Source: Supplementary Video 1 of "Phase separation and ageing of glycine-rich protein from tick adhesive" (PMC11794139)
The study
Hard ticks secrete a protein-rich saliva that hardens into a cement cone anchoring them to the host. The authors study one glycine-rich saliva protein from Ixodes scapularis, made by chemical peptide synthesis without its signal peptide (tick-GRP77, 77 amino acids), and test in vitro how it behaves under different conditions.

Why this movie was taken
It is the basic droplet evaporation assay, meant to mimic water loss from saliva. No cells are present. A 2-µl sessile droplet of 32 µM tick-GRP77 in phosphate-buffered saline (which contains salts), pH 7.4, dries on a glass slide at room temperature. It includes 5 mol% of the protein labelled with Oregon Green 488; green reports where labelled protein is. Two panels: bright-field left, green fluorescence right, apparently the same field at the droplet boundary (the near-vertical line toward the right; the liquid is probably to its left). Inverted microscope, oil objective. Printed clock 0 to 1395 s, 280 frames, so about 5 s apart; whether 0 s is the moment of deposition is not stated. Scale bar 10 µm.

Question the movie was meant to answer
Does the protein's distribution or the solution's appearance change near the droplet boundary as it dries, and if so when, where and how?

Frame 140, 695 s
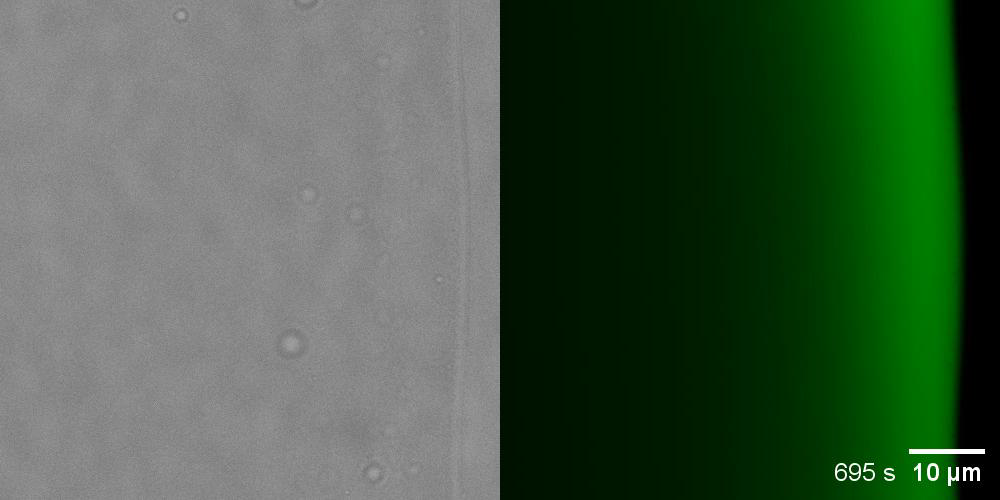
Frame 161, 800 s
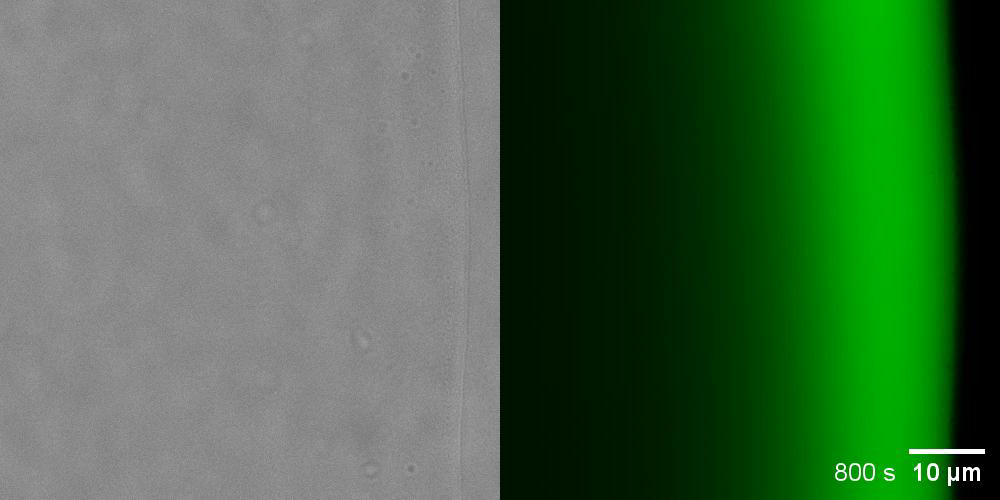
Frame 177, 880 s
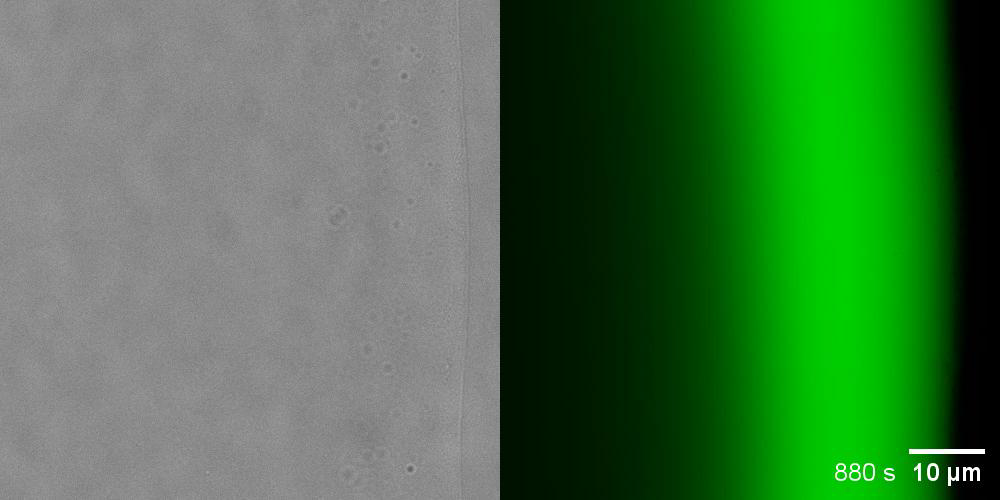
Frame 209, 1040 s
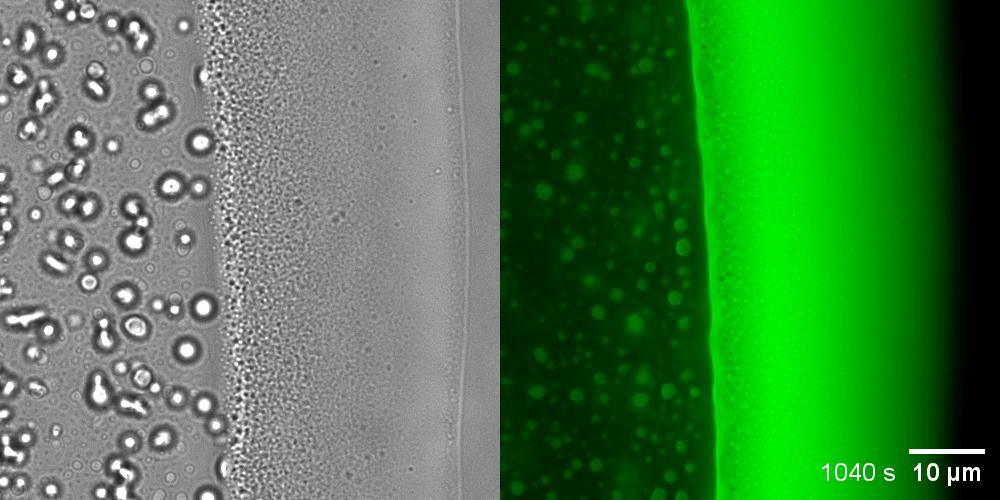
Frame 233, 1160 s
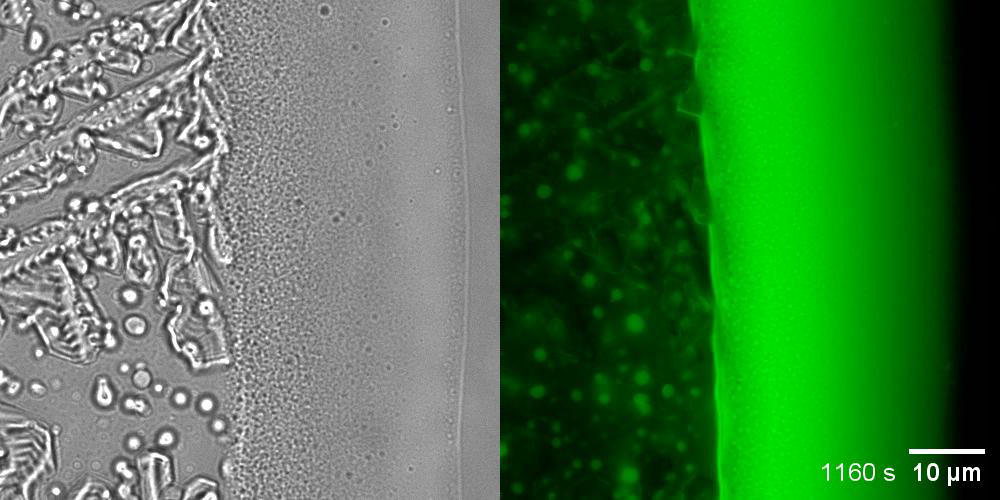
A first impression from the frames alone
A sharp refractive boundary forms before any condensate and before the protein profile becomes a step. Seen: the solution is smooth at 905 s. At 910 s a sharp line runs the length of the field with no bodies on either side. At 915 s Oregon Green still falls smoothly across this zone, and only by 955 s is there a protein step with condensates on its interior side. Known: crossing a binodal usually gives droplets, and drying polymer drops can gel at the foot so that the remaining liquid acquires its own inner edge. Inference: the line may be a directly formed macroscopic interface in a steep protein and salt gradient, or the liquid cap detaching from a thickened or gelled foot, with demixing following. The second would be a change of surface shape and not of composition. The unusual point is the order: line, then protein step, then droplets.

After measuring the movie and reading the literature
Protein rim boundary appears seconds before condensates
In one drying droplet of tick saliva protein, a sharp line marking the edge of a protein-rich rim appears one or two frames before the small protein droplets; the green signal steps at that line as it forms, not after it, and the paper already reports the line as a phase boundary.

When a small droplet of tick-GRP77 in buffered saline dries, protein collects at its edge. The first reader saw a sharp line along the edge before any condensate and, they thought, before the protein formed a step. The first half is right and the second is not. All of this rests on one event; no other movie covers the onset, and surface height, faster onset and protein-free buffer over time could not be tested.

The line is barely above background at 905 s, strong at 910 s, smooth along the whole field, and about 35 µm inside the contact line. Beside it there is no resolved texture at 910-915 s by a measure that rises tenfold when droplets appear. Droplets are plain at 920 s, not 955 s, and spread inward by at least 23 µm by 930 s. The line leads by one or two frames.

By eye green still looks smooth at 915 s because it sits on a steep gradient. Removing each position's earlier trend reveals a step at the line, 4 grey levels at 900 s rising to 24 at 920 s and narrowing to half a micrometre. The contrast exceeds all 105 sham frames, in 10 of 10 row blocks in every frame tested from 890 to 915 s. So the profile begins to steepen 15-20 s before the strong line, and the step grows with it. Signal just inside the line falls while it rises outside at only 3 of 124 frames: 910, 915 and 920 s. Against this, common brightness fluctuates by up to 5 levels, so the inside fall alone is weak at 905-910 s and clear only at 915 s.

This favours a new protein-rich liquid over a mere change of surface shape, but widefield signal mixes concentration and thickness. The paper adds that condensates fuse with the rim and that confocal shows a continuous protein-rich phase. It reports no phase separation in water, with albumin, or with buffer alone, though those single stills cannot exclude a brief line.

The paper reports the finding. Its text defines the onset time by this phase boundary and says droplets follow within a minute; Fig. 2b,c shows the droplet-free line, then condensates 35 s later. Mutants show rim first and droplets spreading later. Edge-first demixing with an inward front is also known in drying polymer mixtures (PMC8160217).

What is left is small: a 10-15 s fall in protein signal reaching about 16 µm inside the line before that strip demixes, seen once and unexplained.

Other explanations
1. Mainly a surface-shape change (liquid cap detaching from a gelled or thickened foot), with demixing following: about 11%. For: thinning would lower widefield signal inside the line, and height was not measured; PBS and BSA stills do not rule out a transient line. Against: signal rises outside while falling inside, the step sharpens to 0.5 µm, and condensates later fuse with the rim, so the rim is liquid at first.

2. Unresolved submicrometre droplets already present at 910-915 s that merge into the line: about 6%. Texture is flat by a measure that detects 920 s, but smaller bodies and events faster than 5 s are not resolved.

3. Imaging artefact (focus, display scaling, splice): about 3%. Against: texture away from the line and contact-line contrast are steady across 905-915 s, and the line persists as the rim edge. Brightness fluctuates in common by up to 5 levels, which contrast cancels.

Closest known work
PMC11794139 (source, opened): same movie, same line, same order of line then droplets; it does not resolve the 5-s sequence of the protein profile. This is the nearest known result. Left as new: only that the green step accompanies the line, and the brief interior fall, in one event.

PMC8160217 (opened in passages): evaporating PEG/dextran drops demix first at the contact line and a phase-separation front moves inward at about 6 µm/s. Differs: two polymers; compartments nucleate first and then coalesce.

PMC8954583 (opened in passages): dextran-rich phase collects at the contact line as a ring, with a PEG/dextran boundary and domains beside it. Differs: two polymers.

PMC10847435 (opened in passages): peripheral and core phases with satellite droplets at the liquid-liquid-air line. Differs: oil-wetted substrate, polymer and protein mixture.

PMC13648271 (opened in passages): salt-driven polymer microphase separation at a receding contact line. Differs: clusters or a lattice.

PMC7828815 (search result only): computed surface-directed demixing with an enrichment layer and droplets in the bulk.

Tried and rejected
Whole-field droplet texture as onset measure: too coarse. Piecewise-linear kink at the line: profile curvature gives nulls of similar size before 905 s. The step fit at 885 s was unstable across blocks. The claim that raw signal inside falls 'for the first time' was dropped: earlier falls of up to 0.8 exist. The claim that the PBS and BSA stills exclude the line was weakened: they are single late or undated frames. Nine sham times were replaced by 105. Line shifts after 925 s were not interpreted. Videos 2-4 as replicates: none covers the onset. Literature search is limited to open PubMed Central titles and abstracts.

